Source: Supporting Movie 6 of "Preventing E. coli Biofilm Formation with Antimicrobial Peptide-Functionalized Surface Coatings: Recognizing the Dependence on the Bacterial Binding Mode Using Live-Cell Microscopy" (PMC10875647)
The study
The authors graft a small antimicrobial peptide (AMC-25-04) to the glass floor of a microfluidic channel by click chemistry, let E. coli bind to it, and follow growth, shape and small movements of single cells in flowing LB medium at 37 °C.

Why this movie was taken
It shows one bacterium of the mutant E. coli-ΔFimA (K12 MG1655 lacking fimA, so without type-1 fimbriae) on the peptide-coated surface, at the late time point, about 160 min into the experiment. A companion movie shows the same strain at 30 min. Label-free brightfield, 63x water-immersion objective, single panel; grey levels are transmitted light, with no fluorescent marker. Footage was acquired at 2 frames per second, so 121 frames would be about 1 min if none were skipped; the movie is stated to play at 25 times real speed. Scale and flow direction are not marked in the frames shown.

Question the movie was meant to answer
How, if at all, does the attached cell move about its position and long axis, and do its two ends and middle move alike?

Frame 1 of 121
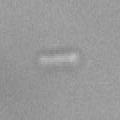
A single E. coli lies lengthwise along the peptide-coated glass, held by contacts between its outer envelope and the grafted AMC-25-04. Antimicrobial peptides of this kind are usually cationic, so they probably grip the negatively charged lipopolysaccharide and, if they reach deeper, disturb the membranes beneath. This mutant lacks FimA, the rod subunit of type 1 fimbriae, and so has lost the long, extensible tethers that normally help E. coli attach. Its hold must come from the cell body, or perhaps from flagella or other surface structures. Flow drag, Brownian forces and any working flagella push against those bonds, so the way the cell moves should show where it is anchored: a pole held alone would act as a pivot, whereas contacts along the whole body would damp both poles and the middle.

The rod is straight and its whole length is visible by refraction, so it appears to lie nearly parallel to the surface. It shows no clear septum and no sister cell beside it. One pole is brighter, which may mean it sits at a slightly different height, though uneven cell contents could look the same. After about 160 min the cell is still attached and not grossly lysed, but one frame cannot show whether it is alive or firmly held.

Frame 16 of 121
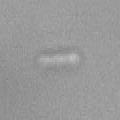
The cell stays held along its length, with no swing of either pole, slide or detachment over roughly 7 s, if no frames were skipped. The dimmer pole and the middle keep their places. The brighter pole changes slightly in outline and the long axis tilts by a degree or so and back, but this is no larger than the variation between neighbouring frames, so it is not yet evidence that one end is looser.

A rod held at one pole alone should let its free end swing visibly within seconds under Brownian forces and changing drag. Its stillness therefore favours several contacts spread along the body, probably between peptide and envelope, although steady flow could also keep a pole-held cell aligned. The brighter pole stays bright throughout, which fits a lasting tilt or uneven contents better than a pole bobbing up and down. Stillness does not show whether the cell is alive, and seconds are too short to see growth.

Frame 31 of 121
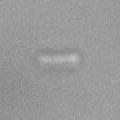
The cell keeps its hold on the peptide surface for another 7 s or so, but during the second half it turns slightly on its contacts. Its brighter pole leans toward one flank for about 4 s, then moves back across by nearly a tenth of a cell width over roughly 3 s. The dimmer pole shifts slightly the opposite way and the middle barely moves. The turn is only about 2 degrees, yet it builds steadily over several frames and exceeds the frame-to-frame scatter. The brighter pole probably has fewer or more compliant envelope contacts, so Brownian force or drag displaces it most, while bonds nearer the other end act as the pivot.

A bacterium partly outside the field passes at about 12 to 13.5 s, more than a cell length from the held cell's flank, travelling from the dimmer-pole side toward the brighter-pole side. It is not captured. Its direction is a first hint that flow runs from the dimmer to the brighter pole. The turn unfolds around the same time, but one coincidence does not show that the visitor pushed the cell.

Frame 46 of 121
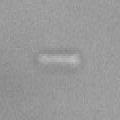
The held cell now makes its clearest move: it rocks by about 5 degrees on its contacts, and both poles take part. For about 2 s it lies nearly in line and tips back toward the flank it leaned to at the start. Within about 1 s its brighter pole then crosses toward the opposite flank, and the turn is complete some 3 s later (if no frames were skipped). That pole travels about a sixth to a fifth of a cell width, while the dimmer pole moves the other way by up to a tenth and the middle hardly shifts. The new orientation lasts to the end of the interval.

Opposite movement of the two ends means that this stiff rod turns about a point between its middle and its dimmer pole, so its firmest envelope–peptide bonds probably lie there. A slack pole jittering under Brownian force should relax in well under a second. A step that then persists fits better with a few contacts letting go and others forming with the cell slightly turned, although a lasting change in drag could do the same, and a working flagellum cannot be excluded.

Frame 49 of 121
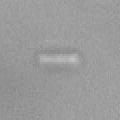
The cell eases part of the way back but keeps its new orientation. Within half a second (if no frames were skipped) the brighter pole gives up roughly a third to a half of its recent sideways move, then holds there for the next second. The dimmer pole stays displaced the opposite way, and the middle keeps its place. The cell therefore turns by only about 2 degrees and does not regain the tilt it had at the start.

A partial step that leaves the dimmer pole where it was suggests some remaining slack at the brighter end, while the contacts holding the turned position persist. This supports the idea that bonds re-formed with the cell slightly rotated, although slowly varying drag remains possible. The dimmer pole loses its rounded outline at once, so that shape was not loosening. The cell neither slides nor detaches.

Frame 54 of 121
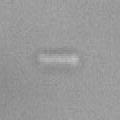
The cell swings back into its fuller tilt over these 2.5 s (if no frames were skipped), so the easing a moment ago did not last. The brighter pole moves again toward the second flank by less than a tenth of a cell width and stays there at the end, while the dimmer pole and middle hold their places. The turn is only 1 to 2 degrees, but it is carried through successive frames.

The cell thus has a preferred turned position with a little give at its brighter end. In other bacteria on glass, adhesion has been explained by many reversible tethers that detach and re-attach one by one without ever all letting go, which gives small confined displacements [PMC5491521]. Similar exchange of envelope–peptide contacts would fit here. There is no progressive loosening: the body does not slide or swing wider. A weakly working flagellum could still contribute, but no regular rhythm is visible, and two images per second would miss fast motion.

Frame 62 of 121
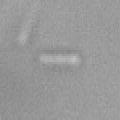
The attached cell keeps its clamp over these 4 s (if no frames were skipped), while another elongated body, probably an unattached bacterium, drifts toward its dimmer pole. The newcomer first shows only at the edge of the field and half a second later lies less than a cell length away, without touching. Its faint, blurred outline suggests it is above the focal plane, though motion during exposure could add blur. It seems to move more sideways than along its own axis, which fits drifting in the medium better than swimming, but two sightings are weak evidence and do not establish the flow direction.

The held cell's middle stays in place, and its brighter pole shows only small changes of outline, so nothing new separates the two ends. The dimmer pole looks softer as the newcomer appears, but this is within compression flicker and is not evidence of a hydrodynamic push or a loosening bond.

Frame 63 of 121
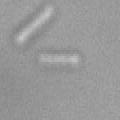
The newcomer is now clearly a second rod-shaped bacterium, about a third longer than the held cell, and it has probably come closer to the focal plane within half a second (if no frames were skipped). Its whole length shows as a bright core between dark flanks, lying oblique to the held cell. The pole nearer the held cell is almost where it was, while the rest of the body has become visible at a shallower angle. This could be a cell tipping down toward the peptide surface, perhaps with one pole touching first, but slower drift or less motion blur would look similar, and one sighting cannot show attachment. The nearly fixed pole weakens my earlier reading of sideways drift.

The held cell keeps its position and axis, with only flicker-sized changes at both poles. Its neighbour, still more than half a cell length away, causes no visible displacement, which fits continued anchoring on the side of the dimmer pole.

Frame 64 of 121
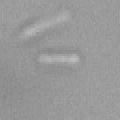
The second bacterium is still free: within half a second (if no frames were skipped) it turns about 20 degrees, closer to the held cell's axis, and its centre shifts by roughly a quarter to a third of a cell length. Both its poles move, the far one about twice as much as the near one, so my suggestion that one pole had touched down is not supported. Its body also fades, most toward the far pole, probably because it is lifting or tilting out of focus, though motion blur could add to this. Brownian tumbling could turn an untethered rod this much, and shear near the wall may contribute. The shift is slow for a swimming *E. coli* and not along its axis.

The held cell keeps its position and axis beside it, and the slight dimming of its dimmer pole is within compression flicker. This contrast between two similar rods supports surface bonds as what suppresses the held cell's motion.

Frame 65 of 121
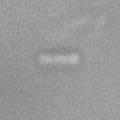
The second bacterium is carried along the held cell's flank and is not captured by the peptide. Within half a second (if no frames were skipped) its body moves on by roughly half to two-thirds of a held-cell length, toward the brighter-pole end. It keeps nearly the same angle but has faded to a faint streak, so it has probably risen from the focal plane. A further faint patch lies ahead of it and may be part of the same cell or something else. Such a step without turning is too large for Brownian motion alone, which I had offered for its turn, so flow or swimming must contribute. Lifting away from the wall into faster medium would explain both the fading and the longer step.

The direction is the same as that of the bacterium that passed along the other flank earlier, which favours flow from the dimmer toward the brighter pole. The held cell does not follow: its middle and dimmer pole stay put, and its brighter pole eases slightly back from the second flank, by an amount close to the measurement scatter.

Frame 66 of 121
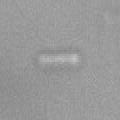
The second bacterium's body has now left the held cell's neighbourhood without being captured. Only a faint patch remains beyond the brighter pole half a second later (if no frames were skipped), a little further along in the same direction. Whether it belongs to that cell is uncertain. The whole visit lasted about 2 s. The newcomer probably never came close enough for its envelope to meet the peptide, since such bonds reach only nanometres and this strain lacks type 1 fimbriae to extend that reach, though a brief failed contact cannot be excluded.

The held cell gives up part of its tilt as its neighbour leaves: the brighter pole moves back from the second flank by a few hundredths of a cell width, a turn of about 1 degree, which continues the easing of the last second. The body neither slides nor detaches. A disturbance from the passing cell could have helped a contact to let go, but the cell's largest turn happened with no visitor in view, so the timing may be chance.

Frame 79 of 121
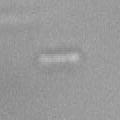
The held cell leaves its intermediate position and turns back to the tilt it had near the start. For about the first 5 s (if no frames were skipped) it lies close to in line, with only small wavering. Around 38 s its brighter pole then steps toward the first flank within half a second and stays there in the three remaining frames. That pole moves by up to a tenth of a cell width. The middle shifts a little the same way and the dimmer pole hardly moves, so this time the rod turns by 1 to 2 degrees about contacts close to the dimmer pole.

Returning to an earlier orientation suggests that the cell has more than one resting position on the surface, probably set by which envelope–peptide contacts are made. The slight kink in its outline is probably compression, because a turgid E. coli wall is too stiff to bend visibly under such small forces.

A faint elongated streak, probably another unattached cell out of focus, appears beyond the dimmer pole only after the turn, so there is no sign that it caused the movement.

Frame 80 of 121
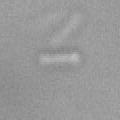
Unattached bacteria are passing along the held cell's flank. Half a second ago (if no frames were skipped), a faint streak lay beyond the dimmer pole. Now a rod about as long as the held cell lies oblique beside its middle, and a second, fainter elongated body lies just behind it. Either could be the earlier streak. If it is the fainter one, it moved by roughly half a cell length; if it is the clearer rod, it moved at least a cell length and turned by roughly 45 degrees. Either step is too large for Brownian motion alone, so flow or swimming must contribute. Their blur suggests they are out of focus, so apparent closeness does not show contact.

Travel from the dimmer toward the brighter pole matches the earlier visitors', which supports flow in that direction. The brighter pole would then be downstream and the firmer contacts upstream, where drag tends to keep the rod aligned.

The held cell keeps its place and its tilt toward the first flank, which began before the visitors came alongside.

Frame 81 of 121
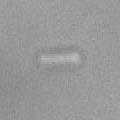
The passing bodies are gone from the held cell's flank within half a second (if no frames were skipped), so the peptide surface did not capture them. They leave no convincing trace elsewhere in view. They either travelled out of the field, which would need flow or swimming, or rose far enough from the focal plane to lose contrast. Because their exit is not seen, it adds nothing to my tentative flow direction. Like the earlier visitor, they probably stayed beyond the nanometre reach of envelope–peptide bonds.

The held cell neither follows nor recoils. Its middle and dimmer pole keep their places, and its brighter pole still leans slightly toward the same flank, with changes no larger than flicker. The tilt began before the visitors came alongside and outlasts them, so a hydrodynamic push is an unlikely cause. A resting position set by its bonds remains the better guess.

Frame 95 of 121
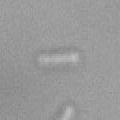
The held cell keeps its tilt toward the first flank throughout these 7 s (if no frames were skipped), easing by only about a degree midway. The tilt neither grows nor fades, and the body does not slide, so the hold is not visibly loosening. Lasting this long, it is not jitter within slack bonds but a resting position, probably maintained by contacts that formed with the cell in this orientation. It is nearly the same tilt as at the start of the movie.

Another bacterium enters in the last second and a half, more than a cell length from the held cell's flank. Its visible pole advances by less than a quarter of a cell length in a second, and its body seems to turn more steeply across the held cell's axis. Its contrast rivals the held cell's, so it is probably near the same focal plane, where flow is slow. Brownian motion plus weak near-wall flow could explain this pace; slow swimming remains possible. With much of its body out of view, attachment cannot be judged.

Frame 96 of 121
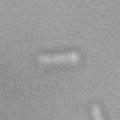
The visiting bacterium is unattached. Within half a second (if no frames were skipped), its visible pole moves about two-thirds of a held-cell length, parallel to the held cell and toward its brighter-pole end. The body also swings by roughly 45 degrees, so that it now slants the opposite way. That turn alone would have carried the visible pole backward, so the hidden centre probably moved further still, perhaps a full cell length.

This corrects my last note: Brownian motion with weak near-wall flow no longer accounts for the pace. Travel largely across its own axis favours being carried by flow over steady swimming, although a swimming reorientation between views cannot be excluded. It goes the same way as the earlier visitors, modestly strengthening the idea that the looser, brighter pole lies downstream.

The held cell stays clamped. Its brighter pole keeps its slight lean, with only flicker-sized changes, as the visitor passes more than a cell length away.

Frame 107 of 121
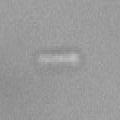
The held cell stays tilted toward the first flank through these 5.5 s (if no frames were skipped), so its resting position persists. The brighter pole eases back slightly after about the first second and a little more in the last view, but the rod turns by only 1 to 2 degrees and never reaches the opposite tilt it held earlier. The dimmer pole and middle keep their places, and the cell neither slides nor pivots further.

This slow, partial relaxation fits many envelope–peptide contacts that hold the cell in one orientation while allowing a little give at the brighter end. Slowly varying drag could also ease the tilt. A pole free in slack bonds would instead flick from frame to frame, and no such jitter is seen here.

The visiting bacterium is gone within the first half second, so it was not captured there. Its departure brings no sudden response from the held cell.

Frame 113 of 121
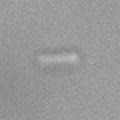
The held cell keeps the same tilt over these 3 s (if no frames were skipped), after deepening it by perhaps a degree within the first second. The brighter pole leans a little more toward the first flank and the dimmer pole shifts slightly the opposite way, while the middle stays in place. These shifts are only a few hundredths of a cell width and, taken alone, lie close to the measurement scatter.

Their pattern matches the large rocking movement seen earlier, when the two poles clearly moved in opposite directions. A stiff rod that turns this way pivots on contacts inside its length, here probably between the middle and the dimmer pole, with some give at both ends and more at the brighter one.

The cell neither slides nor detaches, and no other bacterium is visible, so a passing neighbour is an unlikely cause. Brownian force or fluctuating drag would suffice.

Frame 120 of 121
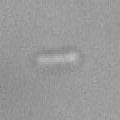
The held cell keeps its tilt toward the first flank for another 3 s (if no frames were skipped), easing by about a degree for one view midway, and then turns further in the last half second. In that last step both ends take part: the brighter pole tips toward the first flank by roughly a twentieth of a cell width and the dimmer pole shifts the opposite way by a similar or smaller amount. The rod turns by about 2 degrees. Its kinked look is probably compression, since the wall is too stiff to bend this way.

Opposite movement of the ends again places the pivot inside the cell's length, so contacts held firmly between the middle and the dimmer pole remain the best guess. The deepest tilt is reached in one step and in one view only, so whether it is a new resting position cannot be said yet.

Over the minute, the cell neither slides nor detaches. Its small turns come as occasional steps between orientations that last for seconds, which fits exchange of a few envelope–peptide bonds more than free jitter. It does not show whether the cell is alive.

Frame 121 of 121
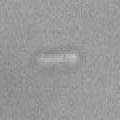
The held cell keeps its deepened tilt in this last half second (if no frames were skipped), with its brighter pole leaning toward the first flank and its dimmer pole still shifted slightly the opposite way. Two successive views now agree on this orientation, so it is more than a flicker. The kink seen a moment ago has mostly gone, and the outline of the pole runs on from the body. That supports compression as the source of the kink, as a stiff rod tilting slightly would look straight.

The movie closes with the cell on its original spot and tilted nearly as it was at the start. Its turns are largest at the brighter pole and smaller and opposite at the dimmer pole, probably because the firmest envelope–peptide contacts lie between the middle and the dimmer pole. One cell cannot show what losing FimA contributes without the parent strain for comparison.

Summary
A single E. coli without type 1 fimbriae stays on the peptide-coated glass throughout the movie, about 60 s if no frames were skipped. Its envelope probably binds the grafted peptide at many points, strongly enough to resist flow drag and Brownian force. It neither slides along the glass nor detaches.

The cell rocks slowly through about 5 degrees and rests for many seconds in each orientation. It starts with its brighter pole leaning toward one flank, eases from about 11.5 s, and crosses to the opposite flank at about 17.5 to 21 s. It stays there until about 31 s, apart from a partial easing at 23 to 25 s. It then moves to an intermediate position, steps back toward the first flank at about 38 s, and stays tilted that way, with a slight further turn at 59.5 s. As the brighter pole moves one way, the dimmer pole usually moves slightly the other way, so the rod turns on contacts between its middle and its dimmer pole. Some of those contacts may let go and re-form, as proposed for other bacteria on glass [PMC5491521].

Unattached bacteria pass at about 12–13.5, 30–32.5, 39–39.5 and 45.5–47.5 s, all travelling from the dimmer-pole side toward the brighter-pole side, which is probably the flow direction. None is captured. The cell eases its tilt while the second one leaves, but its two clearest turns, at about 18 and 38 s, happen with no visitor in view. Seconds are too short to show growth, and nothing here shows whether the cell is alive.

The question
Largely answered for this one cell. It keeps its position and rocks by about 5 degrees in the plane of the glass. Its parts do not move alike: the brighter, probably downstream, pole moves most, by about a fifth of a cell width in all; the dimmer pole moves less, by up to about a tenth, mostly in the opposite direction; and the middle moves least in the main turn. Frames 1, 95 and 121 show the first orientation, frames 43 and 57 the opposite one, and frame 74 an intermediate one. Frames 35–43 show the clearest turn, and frames 76–79 the step back. The movement is slow: orientation is almost unchanged from one frame to the next. In the companion movie that the file order gives as the same strain at 30 min, the same end flicks four to five times as far between successive frames, so the lack of fast jitter here is not simply a limit of the footage. Rotation about the long axis cannot be seen, compression makes the exact size of the dimmer pole's movement uncertain, and two frames per second misses faster motion.

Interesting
1. The cell spends most of the minute near two orientations, one at 0–12 s and again from 38 s, the other at about 18–31 s. It may switch between two sets of contacts rather than jitter freely. Confidence is moderate that the steps are real and low for their cause, with so few switches. Tracking the axis in longer, faster, uncompressed footage would give dwell times to test bond switching against slow changes in drag.

2. Unattached bacteria pass within about a cell length without being captured. They may simply stay too high, or the peptide may be masked by medium or debris by 160 min. Non-capture is fairly certain; the cause is not. Capture rates for fresh and aged coatings, and for the parent strain with fimbriae, would help.

3. The cell is alone and shows no clear septum, although E. coli in warm LB usually divides in well under an hour. Its growth may be inhibited, its daughters may have been washed away, or it may have arrived recently. Confidence is low. Continuous tracking from arrival, with a viability dye, would separate these.

